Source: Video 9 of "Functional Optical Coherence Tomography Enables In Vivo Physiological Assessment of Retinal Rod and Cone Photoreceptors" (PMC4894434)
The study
The authors built a fast, high-resolution optical coherence tomography (OCT) system with a fundus camera and light stimulator. They use it to image the retina of living, anaesthetised adult northern leopard frogs (Rana pipiens) and look for changes in reflected near-infrared light after visible light stimulation.

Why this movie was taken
It illustrates a processing step, image registration, done before signals are calculated. It is paired with Movie 8, the images before registration. The registration has three steps: correction of rotation, correction of large displacements by cross-correlation, and fine correction using the centroid of a bright landmark. Each frame is an OCT B-scan, a cross-section of the retina with depth running vertically and lateral position horizontally. Grey level is reflected light intensity; there is no dye or label. One panel, no layer labels. Frame rate, scale and whether or when a stimulus was given are not stated for this movie; the paper's other recordings are at 100 or 500 frames per second.

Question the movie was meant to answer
How does the position of the retina in the image behave over time after registration?

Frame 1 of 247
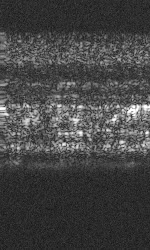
This is the retina of a living, anaesthetised frog, seen in cross-section by the near-infrared light its own structures scatter back. The dark space above is probably vitreous. The first granular band would then be inner retina, mostly the inner plexiform layer, where bipolar and amacrine cells synapse onto ganglion cells. The darker zone beneath fits the weakly scattering cell bodies of the inner nuclear layer, and the thin broken line below it fits the outer plexiform layer, where photoreceptors contact bipolar and horizontal cells. The thick, brightest band probably holds photoreceptor inner and outer segments, merging into pigment epithelium and choroid; frog rods have unusually large outer segments packed with rhodopsin-bearing discs. These assignments rest on order and reflectivity, since nothing is labelled.

Photoreceptors turn absorbed visible light into slower glutamate release, and the study asks whether that activity alters infrared scattering. Such changes are small, so tissue displacement by heartbeat, breathing or eye movement could mimic them.

Here the retina is intact and its layers lie flat and parallel, giving a baseline position. The grain is largely speckle, so it does not resolve single cells, and the streaked edge is probably an acquisition or registration artefact. One frame shows neither motion nor a light response.

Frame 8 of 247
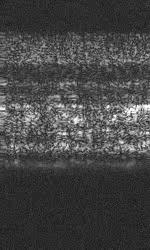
The retina holds its place over these frames: the inner surface, the thin outer plexiform line and the photoreceptor band stay at the same depth, with no visible swelling, thinning or bending. The strongest scatterers in the photoreceptor band, including the bright cluster at its inner edge, also keep their lateral positions, so the same patch of tissue is probably still being sampled. Since this is after registration, the living eye may still have been moving.

The finer speckle does change, in the plexiform and photoreceptor bands alike, but mostly gradually, with neighbouring frames sharing much of their pattern. Pure detector noise would reshuffle every frame. More likely, scatterers shift by less than the resolution, or pulse and breathing carry the retina slightly out of the imaged plane, which in-plane alignment cannot undo. Blood flow and organelle movement could contribute. Because the change is not confined to photoreceptors, it gives no evidence of a light response.

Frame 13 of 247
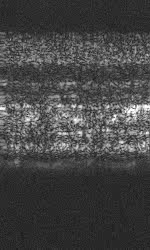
The retina again keeps its position and thickness: the inner surface, outer plexiform line and both edges of the photoreceptor band stay at the same depth, and the strong scatterers within that band stay in place. Nothing suggests that photoreceptors swelled or shortened at this resolution.

The fine speckle changes in two steps, a small one and then a larger one at the end, in the plexiform and photoreceptor layers together, and several bright patches become slightly weaker. Between steps the picture hardly changes because each image is held for two or three frames, so the abruptness belongs to playback and not to the tissue.

A change in photoreceptor discs or membranes should begin in that layer. A change shared by every layer fits better with the eye slipping slightly through the imaged plane, perhaps with pulse or breathing. The stable landmarks show tissue held in register, with no identifiable light response.

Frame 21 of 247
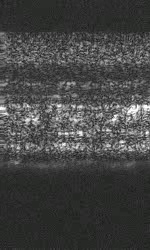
The retina stays in register, with the inner surface, plexiform layers and photoreceptor band keeping their depth and thickness, so there is still no visible photoreceptor swelling or retinal bending. Within the photoreceptor band, individual scatterers change strength without moving: a bright patch at mid-depth fades, while a row of reflectors deeper down, perhaps near the outer segments, becomes about a tenth brighter. The short reflective segments just inside this band, possibly outer nuclear layer or limiting membrane, also weaken.

In other frog recordings, light-evoked signals include neighbouring increases and decreases, so mixed signs alone do not exclude a photoreceptor response. Here, though, the outer plexiform line and inner retina change texture over the same frames, which a response starting in photoreceptors would not predict. A slight slip through the imaged plane, altering how scattered waves interfere, is the simpler explanation. The change comes in small steps only because each image is held for two or three frames.

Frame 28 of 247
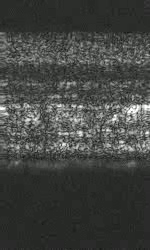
The retina stays locked in register, and its layers keep their spacing from the inner surface down to the faint band beneath the photoreceptors. That deepest band is probably choroid or sclera, dim because melanin in the pigment epithelium and the scattering layers above it leave little light to return. Its unchanged distance from the photoreceptors gives no sign of outer-segment lengthening or fluid-driven swelling at this resolution.

The row of reflectors deep in the photoreceptor band, which had become more distinct earlier, now softens slightly without moving, as does a mid-depth patch. That earlier gain was therefore not sustained, which fits fluctuating interference between scattered waves better than a lasting change in rod discs or membranes. The large cluster at the band's inner edge persists, so nearly the same tissue is still being sampled. The texture turns over in all layers together, as expected if the whole retina is moving slightly through the imaged plane.

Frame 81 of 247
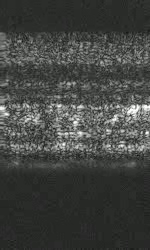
The retina ends this interval in the same state and register: the inner surface, outer plexiform line, photoreceptor band and faint deep band keep their spacing, giving no sign of lasting outer-segment lengthening or swelling.

Its fine scattering pattern, however, leaves and comes back twice, around frames 33 and 61, about 28 frames apart. Each time, the deep photoreceptor reflectors shorten to a brief streak, the mid-depth patch spreads out, and a short reflector strengthens just inside the band. Then the longer row returns, and by the end a compact patch has too. The inner retina changes and recovers over the same frames, so this is a property of the whole tissue and not of photoreceptors.

For speckle to recur, the scatterers must return almost to their earlier arrangement. Tissue therefore probably slipped slightly through the imaged plane and sprang back, as pulse or breathing could cause. Random organelle movement or a lasting photoreceptor response would not readily restore it. Without a frame rate, the rhythm cannot be assigned to heart or lungs.

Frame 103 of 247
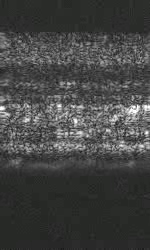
The photoreceptor band switches to a new scattering pattern near the end of this interval, while the rest of the retina carries on as before. First comes another whole-retina excursion: the deep photoreceptor row shrinks to a short streak and the mid-depth patch breaks up, with inner retinal texture shifting too, and the tissue starts back.

From about frame 98 to 101, however, the photoreceptors depart from their earlier pattern. The row becomes doubled in depth, the patch turns taller and more compact, an oblique streak appears nearby, and the large inner-edge cluster looks smaller. The inner plexiform layer and outer plexiform line still match their patterns from earlier cycles, so a slip through the imaged plane, which had altered every layer together, does not explain it.

A change confined to this layer is what a photoreceptor light response would produce. In the same study's stimulated recordings, mixed brightening and dimming appears in this band after a quiet start. Light was therefore probably delivered here, although nothing in the frames marks it. Isolated frog-family rods shorten within tens of milliseconds of a flash (Xenopus, PMC7384764); such movement of discs would alter interference without visibly moving the band's borders, which stay in place.

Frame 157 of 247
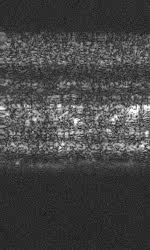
The photoreceptors complete their change within the first few frames, by about frame 108, and then keep the new pattern. The inner retina and outer plexiform line go on returning close to the patterns they had earlier in the movie, but the photoreceptor band does not, even at matching points of the cycle. That persistence in one layer supports a photoreceptor response, probably to light, over eye motion, although no stimulus is marked.

The whole-retina rhythm continues on top of it, with two more excursions, around frames 117 and 145. In each, the mid-depth reflector rounds up and brightens as the row below thins to short streaks and a nearby oblique streak weakens; then the reflector's branched top, a blockier row and the streak largely return. This still fits tissue slipping elastically through the imaged plane, probably with pulse or breathing.

The inner surface, outer plexiform line, photoreceptor borders and faint deep band hold their spacing, so any change in outer-segment length is too small to see. The doubled row survives in shortened, broken form and the inner-edge cluster persists, as expected if scatterers deeper in the band rearranged while the band stayed in place.

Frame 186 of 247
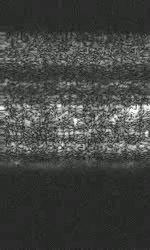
The photoreceptors keep the pattern they adopted after frame 98, while the retina as a whole makes one more excursion and return. The inner surface, outer plexiform line, both photoreceptor borders and faint deep band stay at unchanged depths, again without sustained swelling or outer-segment lengthening at this resolution.

Within the photoreceptor band, the scattering pattern first holds nearly steady, then shifts: the mid-depth reflector brightens and its neighbours rearrange, before its compact, branched form largely returns. Outer plexiform and inner retinal texture change at the same time, so this part is the whole tissue slipping elastically through the imaged plane, probably with pulse or breathing.

Recovery is incomplete. The broken, blocky deep row now looks like a thinner, beaded single line, while the band's borders have not moved. That resemblance to the early row is only local: the band as a whole does not match its arrangement before frame 98, so the probable light response has not reversed. Slow drift, seen in all layers, probably accounts for the latest changes, and the persistent inner-edge cluster shows that nearly the same tissue is sampled.

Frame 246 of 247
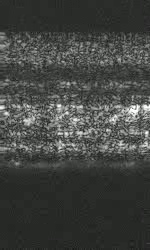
The retina ends the movie in register, with its inner surface, outer plexiform line, photoreceptor borders and faint deep band at unchanged depths, so there is no visible outer-segment lengthening or swelling. Registration has held the layers, but the tissue's scattering pattern still cycles, twice in this interval.

In the latest excursion, the tall cluster at the photoreceptor band's inner edge flattens as the deep row shortens and outer plexiform texture shifts. The cluster then regains its height and downward tail, and the row partly returns, over roughly 28 frames. Such recovery across layers again favours elastic slippage through the imaged plane, which in-plane alignment cannot remove.

Each image is held for two or three frames, so one cycle spans about 11 distinct images. At 100 images per second that would be about nine cycles per second, probably too fast for an anaesthetised frog's heartbeat or breathing. The images may therefore be subsampled, or the rhythm mechanical. The softer mid-depth reflector and more broken row suggest slow drift. The photoreceptor band still does not return to its arrangement before frame 98, so its probable light response persists to the end.

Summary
In the living frog retina, photoreceptors convert light into changes in glutamate release, which bipolar and horizontal cells receive in the outer plexiform layer. Membranes and organelles scatter infrared light, giving the layers contrast; the layer names here are inferred from order and reflectivity. The study looks for light-evoked scattering changes, which eye movement can mask.

From frame 1 to 246, the inner surface, outer plexiform line, photoreceptor band and faint deep band kept their depth and spacing, without visible swelling or outer-segment lengthening. Two kinds of change went on inside the layers. Throughout the movie, the speckle of every layer left and returned about every 28 frames, nearly nine cycles in all, with slow drift underneath; elastic motion through the imaged plane, probably from pulse or breathing, fits best. From about frame 98 to 108, the photoreceptor band alone switched to a different pattern and did not switch back, while the plexiform layers kept cycling through their earlier patterns. That is probably a light response, although no stimulus is marked.

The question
After registration, the retina stays in nearly the same place throughout the movie. Compared with Movie 8, the same recording before registration, in which the retina bobs in depth by about 3% of the photoreceptor band's thickness in a rhythm of about 28 frames, the remaining excursion is about 0.6%. Sideways movement falls about threefold. The original motion was already small, so the improvement is hard to see by eye.

The movie answers clearly for in-plane position, but only partly for the tissue itself. Speckle still changes with the same rhythm, and no further in-plane shift restores it, so residual out-of-plane motion probably remains. Without a scale, these movements cannot be given in micrometres.

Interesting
First, the photoreceptor band changes alone near frame 98, after about 40 distinct images. About equal areas brighten and dim, so mean reflectance barely changes. The inner edge of the band is largely spared and the deeper part changes most, which suggests outer segments. The change is also present before registration, so the correction did not create it. I am confident that it is confined to this layer, and moderately confident that light caused it. Isolated Xenopus rods shorten by 0.1 to 0.3 micrometres soon after a flash (PMC7384764), probably too little to see here as a border shift. Repeating the recording with a marked flash, without a flash, and after rhodopsin bleaching would test it.

Second, the whole-retina rhythm has an unknown source. The recurrence is clear, but one cycle is about 11 distinct images, or nine per second at 100 images per second, probably too fast for this animal's heart. Subsampled images or vibration are possible. An electrocardiogram and breathing trace alongside timestamped OCT would separate them.

Third, the cluster at the photoreceptor band's inner edge persists through both kinds of change, becoming only slightly dimmer near frame 100. It may mark a stable structure, perhaps mitochondria-rich inner segments or an oil droplet in some cones. The persistence is clear, the identity a guess. Matching OCT to histology of the same site, with mitochondrial and cone markers, would test it.

